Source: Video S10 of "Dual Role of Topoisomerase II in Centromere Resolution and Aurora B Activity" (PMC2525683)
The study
The authors use RNA interference or inhibitors to remove or block topoisomerase II (TOPO II, an enzyme that removes interlinks from DNA) in cultured cells, mainly Drosophila S2 cells, and follow chromosomes, centromeres and spindle attachment through mitosis.

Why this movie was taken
It belongs to the double-depletion experiments, used to ask about the relation between TOPO II and cohesin, the complex that physically links sister chromatids. Live S2 cells were depleted of both TOPO II and the cohesin subunit RAD21, 96 h after adding double-stranded RNA, for comparison with loss of either protein alone. RFP-H2B (red) marks chromatin; CID-GFP (green) marks centromeres. Left: merged colours. Right: the same field, CID-GFP alone in white. Confocal z-stacks, 10 optical sections covering 10 µm, were taken every 15 s. The caption mentions colour labels for paired CID-GFP dots, but none are visible in the first and last frames. No clock or scale bar is visible there. Video S11 has the same caption; the file number points to S10.

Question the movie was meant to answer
How do the chromosomes and their centromeres behave during mitosis when both TOPO II and RAD21 are depleted?

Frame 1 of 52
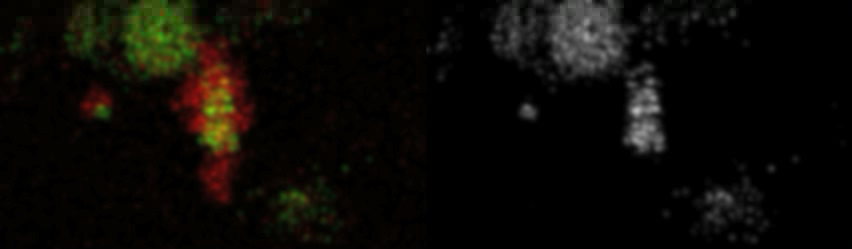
The system is the mitotic chromosome and its spindle attachments in a Drosophila S2 cell. RFP-H2B reports chromatin, and CID-GFP, the fly centromeric histone H3 variant, marks where each kinetochore assembles. Normally two links hold sister chromatids together: cohesin, and the DNA intertwines left by replication. These let sister kinetochores pull toward opposite poles under tension until anaphase, when separase cuts RAD21 and TOPO II resolves the remaining intertwines. With both depleted, the movie asks whether unresolved DNA links can hold sisters together without cohesin, and whether their centromeres attach and move correctly.

The cell is already in mitosis and looks metaphase-like: condensed chromatin forms a plate, with most CID signals in a central band and arms spreading to both sides. The spindle is unlabelled, but its axis probably runs across this plate. Some centromere spots lie side by side across the band, as bioriented sisters would, though crowding prevents secure pairing. One small chromatin mass with its own CID signal sits well away from the plate, its centromere on the plate-facing side. It could be an uncongressed chromosome or a prematurely separated chromatid. Such a plate would be surprising if all sister linkage were gone, but depletion may be incomplete. Diffuse CID-GFP nearby probably belongs to neighbouring cells.

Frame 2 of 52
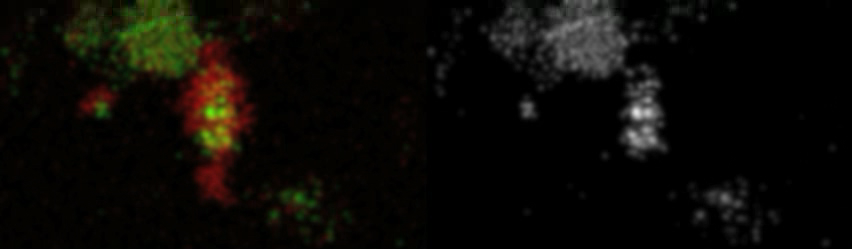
The chromosomes remain held at the plate over these 15 seconds, with no separation of chromatin or centromeres toward the poles. Two strong CID spots now stand out side by side across the middle of the plate, along the probable spindle axis. That is the arrangement expected of bioriented sister kinetochores still tied together, and it slightly supports the pairing suggested earlier. Their brightening alone is not evidence of movement, since centromeres shifting slightly in depth, or noise, could produce it, and two neighbouring chromosomes could mimic a pair.

The outlying chromatin mass keeps its position and its centromere still sits on the plate-facing side, so it has made no visible progress toward the plate. It may lack an attachment that can move it, or be held near a pole by one; 15 seconds is too short to tell.

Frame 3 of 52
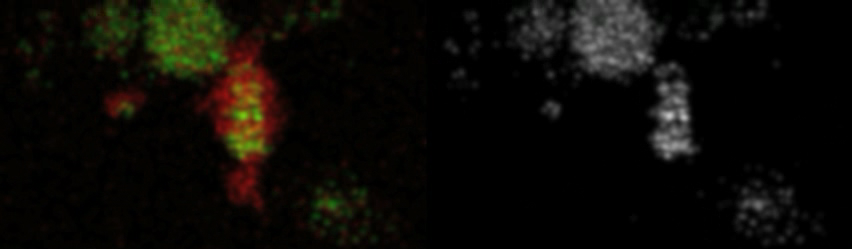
The metaphase-like plate still holds, and its centromeres look slightly more ordered. The strong CID pair persists across the middle of the plate with a somewhat wider gap, and a fainter side-by-side pair with similar orientation is now visible farther along the plate. Repeated pairs across the probable spindle axis are what bioriented sisters would give, so some linkage probably still resists the pull toward the poles. That linkage could be unresolved DNA intertwines or leftover cohesin, and the movie cannot yet tell them apart. The wider gap could reflect kinetochore stretching, but it is small enough to come from depth or noise.

The outlying chromosome or chromatid has not congressed: the whole field shifted together, neighbouring cells included, and its distance from the plate is essentially unchanged. Its centromere now lies nearer the middle of its chromatin, which weakens the earlier reading that it consistently faces the plate.

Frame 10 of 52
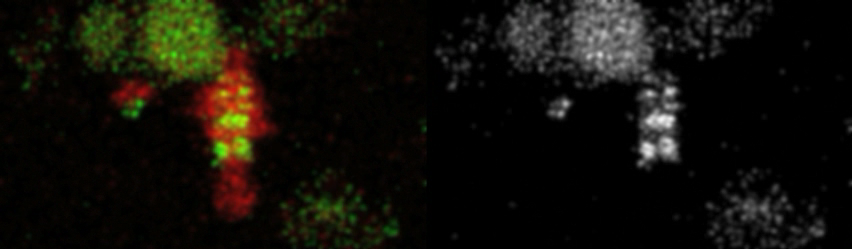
The plate's centromeres have sorted, over about 105 seconds, into two clearer facing rows, as kinetochores would if pulled toward opposite poles while their chromatin still ties them together. A gap opens between the lowest clusters, but the mean spacing of the rows hardly changes and the chromatin stays in one mass, so this is alignment under probable tension rather than anaphase. Facing spots need not be sisters: in the study's TOPO II-only cell at 96 h, which also forms two rows, both members of each annotated centromere pair go to the same pole. The rows therefore strengthen the case for surviving linkage without proving that each chromosome is bioriented. The study's RAD21-only cell keeps scattered centromeres and no plate for about 50 minutes, and fly embryos with cleaved RAD21 also fail to form plates (PMC2258333), so losing TOPO II as well may be what preserves enough linkage for this plate.

The outlying chromosome is now congressing: its distance to the plate shrinks by roughly a fifth, beyond the shared drift of the field. Its centromere signal lies along one side of its chromatin and has broken into two spots, each of which looks double here. They could be two joined sisters, or two neighbouring centromeres whose own sisters are unresolved; noise could also split a spot.

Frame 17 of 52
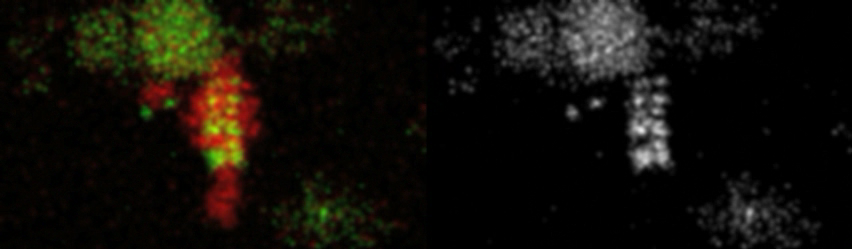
The outlying chromosome is being drawn out along the probable spindle axis as it congresses. Its CID signal has parted, first within about 30 seconds and then wider, into one spot nearer the plate and one trailing, while its distance to the plate falls by about a third. The two spots could be sister kinetochores pulled toward opposite poles: they share one chromatin mass holding about 7–8% of the H2B signal, near the share of one chromosome in S2 cells, which carry about two X chromosomes and four autosome sets (PMC2826376). Alternatively, each spot is itself an unresolved sister pair. Both spots are elongated and sometimes double, and the study's annotated rendering of this same cell marks each as a separate centromere pair. That would suit loss of TOPO II, since inhibiting it in late metaphase blocks centromere separation in other systems (PMC1820851). A lone chromatid is unlikely either way.

The kinetochore nearer the plate probably leads through microtubules from the far pole. The chromatin lies to one side of both centromeres, its arms probably pointing away from the spindle's core.

The plate's two centromere rows remain, with no progressive parting. Linkage still seems to resist spindle pull, but its molecular identity, and which spots are sisters, remain open.

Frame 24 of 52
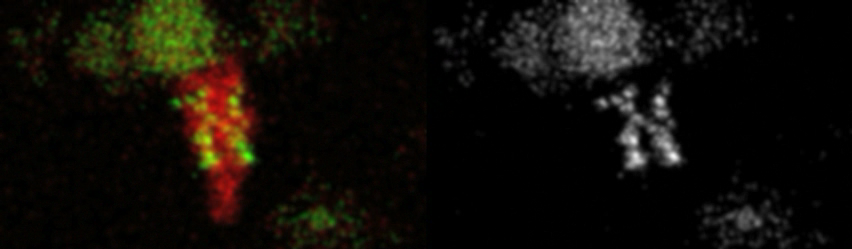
Anaphase has probably begun: the two CID rows stay close at first, then part progressively over about 75 seconds, and their spacing roughly doubles. The near-synchronous parting along the plate argues for regulated release rather than linkage failing one chromosome at a time, though slow stretching is not excluded. It shows that the two rows are losing their ties, not that each chromosome's sisters are parting, because the partners across the gap were never identified. Some CID signals near the middle still lie between the rows.

The outlying chromosome has merged with the plate just as the rows open. That is consistent with the checkpoint waiting for its attachment, whether or not the attachment is correct. Its nearer centromere now overlaps the upper end of the row on its own side and can no longer be told apart there, while the trailing one remains just outside that poleward-moving row.

The centromeres lead, but the chromatin between them is still continuous, and the long arm mass beyond the centromere band has not visibly split. Early anaphase arms would lag anyway. If they stay joined, unresolved DNA intertwines become the likelier link; RAD21 depletion does not remove those directly.

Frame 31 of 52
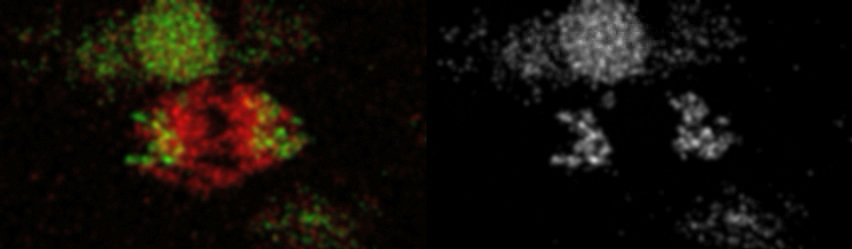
Anaphase is now unmistakable, and the outlying chromosome's two centromeres go to opposite sides. Over about 105 seconds the CID groups roughly triple their separation, slowly at first and then faster. A CID spot at the upper end of the near row crosses the widening gap and joins the far group within about 75 seconds. In the study's annotated rendering of this cell it is the outlier's leading centromere, marked as a pair whose two members travel together, while the trailing spot, also marked as a pair, stays at the poleward edge of its own group. If that marking is right, each is a nondisjoined sister pair; if each spot is a single sister, this is normal segregation of one chromosome. The projected images alone cannot decide.

The chromatin is stretched instead of cleared. The long arm mass below the centromeres is drawn inward and spread into an arc joining both sets, while holes open centrally, so some arms have parted or been pushed aside by the spindle midzone. An untreated cell of the study shows a similar ring of trailing arms 90 seconds into anaphase, so the arc does not by itself show unresolved DNA intertwines; persistence is the test.

A separate faint CID spot, continuous with the upper tail of the near group, now lies toward the midzone and may be a lagging centromere.

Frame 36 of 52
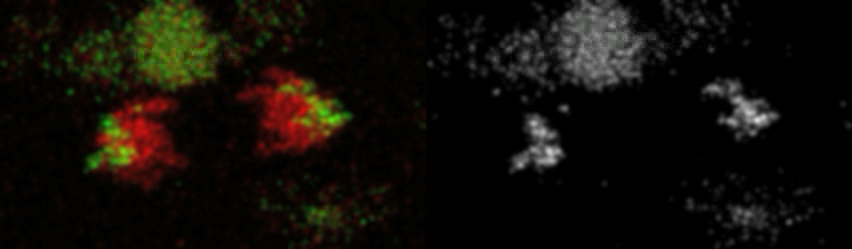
The two chromatin sets have separated visibly: the last connections give way within about 30 seconds, and the arms then draw in behind their centromeres. The arc below thins and parts, leaving facing arm tips on both sides that shorten as a clear midzone widens. The CID groups keep moving apart at a fairly steady pace, nearly doubling their separation over 75 seconds, as expected if chromosome-to-pole movement and spindle elongation continue. The chromatin is shared almost evenly, within about 10%, but equal bulk does not show that every sister pair was split.

Release comes nearly 3 minutes after the rows began to widen, against about 2 minutes from anaphase onset in the study's untreated cell and nearly 4 in its TOPO II-only cell at 96 h. With one cell of each, the bridging arc here is therefore best read as long trailing arms, perhaps with intertwines resolved late. Residual TOPO II could have done that, perhaps more easily without cohesin; tearing, or threads too faint for H2B to show, remains possible.

The faint CID spot persists and travels with one set at a nearly constant distance behind its main cluster, along a trailing strand of chromatin. It is therefore probably a lagging centromere rather than noise, attached well enough to follow but not to catch up.

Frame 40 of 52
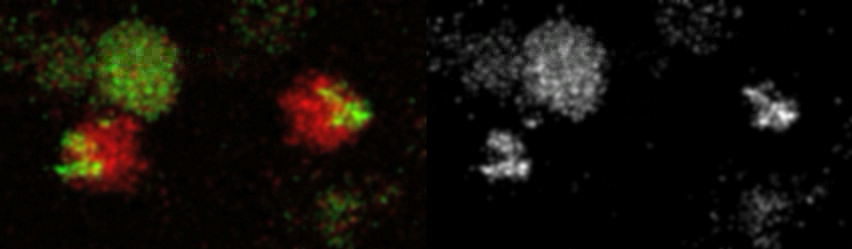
The cell is in late anaphase: the two sister sets keep moving apart while each gathers into a compact mass. The CID groups separate by about a further 30% in 60 seconds, somewhat slower than before. With arms already drawn in and centromeres at the poleward end of each set, spindle elongation probably now contributes much of the movement, though unlabelled poles leave this untested.

The trailing arms shorten into rounder masses on both sides, and no H2B-positive bridge remains in the midzone. This favours actual release over a persistent tether, and makes long trailing arms or late-resolved intertwines the simpler reading. Threads too thin for H2B to reveal are not excluded.

The laggard CID spot still keeps its offset from its main cluster but now sits on the side edge of the chromatin, whose strand has retracted around it. It is better read as a peripheral centromere travelling with its set than as one being left behind; weak or merotelic attachment remains possible.

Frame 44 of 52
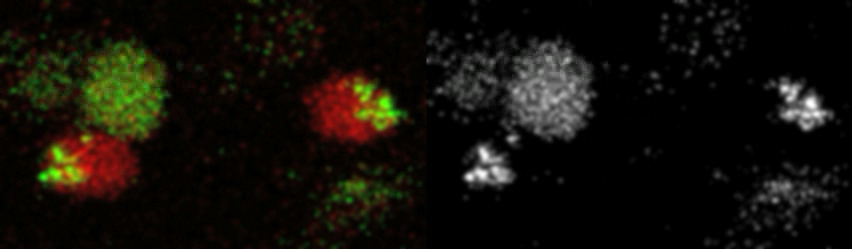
The cell is moving from late anaphase toward telophase: its two chromatin sets still separate while each settles into a single rounded mass. The CID groups move apart by about another 15–20% in 60 seconds, less than in the previous minute, so elongation continues but is slowing. The ragged arm tips facing the midzone have been drawn in, and each set is now a smoother oval, as when arms finish retracting and chromosomes coalesce. Nuclear envelope assembly may be starting, but it is unlabelled.

CID foci stay clustered at the poleward end of each set, so centromere-first polarity survives arm retraction. The midzone stays free of H2B-positive bridges or fragments, which further weakens the idea of a lasting bulk tether.

The peripheral CID spot stays at the side of its set and may be slightly nearer the main cluster, so it is being included rather than left behind, although an earlier attachment error is still possible.

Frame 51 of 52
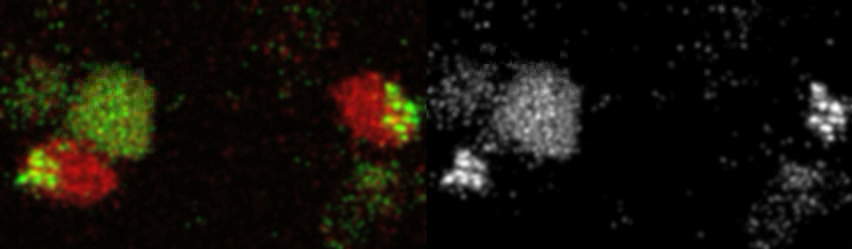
The cell is finishing chromosome segregation, as spindle elongation probably runs down. The CID groups move apart by only about another 14% over 105 seconds, nearly all of it in the first minute. Each chromatin set remains one compact mass, with no clear expansion that would signal decondensation. Whether envelopes or a cleavage furrow are forming cannot be seen with these markers.

Centromeres remain at the poleward end of each set. In one set their foci form a broader, better-resolved array across that face, perhaps because the set has rotated or its centromeres have spread. The other keeps its tight cluster.

The peripheral CID spot fades and merges with weak signal beside the neighbouring nucleus, so its inclusion, suggested last time, cannot be confirmed.

No H2B-positive bridge reappears, so this double-depleted cell has formed a plate and divided its chromatin into two sets without a visible lasting tether. That does not show that sister centromeres were shared correctly, since a nondisjoined pair would sit unnoticed inside either cluster. Bulk arm release may reflect easier resolution of intertwines once RAD21 is lost, or residual protein. In budding yeast, persistence of intertwines after S phase depends on cohesin, which slows their removal by TOPO II (PMC3240746), but only residual TOPO II could exploit that here.

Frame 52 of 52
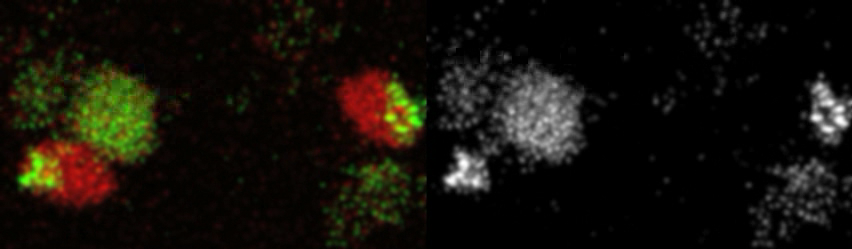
The chromosome sets have essentially finished moving apart: over these last 15 seconds the CID groups gain only about 1%, within frame-to-frame jitter, which fits a spindle whose elongation has run down, although so short an interval cannot prove it has stopped and one set now reaches the edge of the field. Both chromatin masses stay compact, with no H2B-positive bridge between them and no visible decondensation.

In the set with the broader centromere array, the CID foci outline a rough ring around a patch of chromatin. Centromeres drawn toward one pole can form such a rosette, and a slight tilt would expose it, so this favours rotation over active spreading. Noise or depth changes could also regroup the foci. The other set keeps its tight poleward cluster.

The movie therefore ends with centromeres still poleward and the chromatin in two separate masses. Despite the double depletion, this cell aligned its chromosomes and released its bulk arm links in a bipolar anaphase. Whether individual sister centromeres disjoined is not shown by these clusters, and the study's annotated rendering of the same cell follows three centromere pairs that each end at a single pole.

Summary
Kinetochores, built on CID-marked centromeres, pull chromatids toward opposite poles while cohesin and DNA intertwines resist until anaphase. This cell starts with a metaphase-like plate and one outlying chromosome (frame 1, 0:00). By frame 10 (2:15) the plate's centromeres form two facing rows. The outlier moves inward, and by frame 17 (4:00) its CID signal has parted into two spots along the probable spindle axis. It reaches the plate as the rows begin parting, by about frame 24 (5:45). The outlier's leading centromere then crosses to the far group while its trailing one stays behind (frames 25–31). At frame 31 (7:30) the centromeres lead widely separated groups while chromatin arms still span the midzone. The last visible connections give way before frame 36 (8:45). Arms then retract into two masses of nearly equal chromatin, with no visible bridge at frame 40 (9:45). Separation slows, probably as spindle elongation ends, and centromeres remain poleward at frame 52 (12:45). Spindle, envelopes and furrow are unlabelled.

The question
Partly answered. The double-depleted cell forms a plate with two centromere rows (frames 10–17), enters a roughly synchronous bipolar anaphase (frames 24–31), and clears its arms without a lasting H2B-positive bridge (frames 36–52). It behaves more like the study's TOPO II-only cell at 96 h, which also forms rows and parts its chromatin, than its RAD21-only cell, which keeps scattered centromeres and no plate for about 50 minutes. Linkage independent of normal cohesin, probably unresolved DNA intertwines, could therefore hold the plate together, although residual cohesin is not excluded. A bipolar anaphase does not mean that sisters disjoin. The annotated rendering of this same cell (Video S11) marks three centromere pairs, and both members of each go to one pole, as in the annotated TOPO II-only cell; the annotated pairs in the untreated cell split. On that reading, sister centromeres remain unresolved without TOPO II even when RAD21 is depleted. The projected images here only weakly resolve the doublets, so nondisjunction rests largely on that annotation. Each condition is one cell without depletion measurements.

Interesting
1. *The outlier's two CID spots go to opposite poles (frames 17–31).* They may be two sisters of one chromosome, as their single small chromatin mass suggests, or two unresolved sister pairs, as the annotation and their doubled shape suggest. The crossing is fairly clear; its meaning is not. Test: label one chromosome's centromeric repeats and count copies in each daughter.

2. *Anaphase begins as the outlier joins the plate (frames 17–24).* The spindle checkpoint may still sense attachment, even if some attachments link both sisters to one pole. Low to moderate confidence, since one coincidence proves little. Test: image Mad2 or BubR1 on late chromosomes, and see whether removing Mad2 lets anaphase start before they arrive.

3. *Arms form an arc across the midzone, then release within about 30 seconds (frames 31–33).* The untreated cell shows a similar arc that clears somewhat sooner, so this may be long arms clearing, late decatenation by residual TOPO II, or tearing. The release is clear; its cause is not. Test: measure TOPO II in each imaged cell, add an inhibitor at anaphase onset, and stain for PICH-like ultrafine threads and DNA damage.

4. *One faint CID spot trails its set at a nearly steady offset (frames 31–44).* It may be a weakly or merotelically attached kinetochore. Moderate confidence that it is a centromere, low on its attachment; it is lost near a neighbouring nucleus by frame 51. Test: label microtubules and follow it with finer z-sampling.

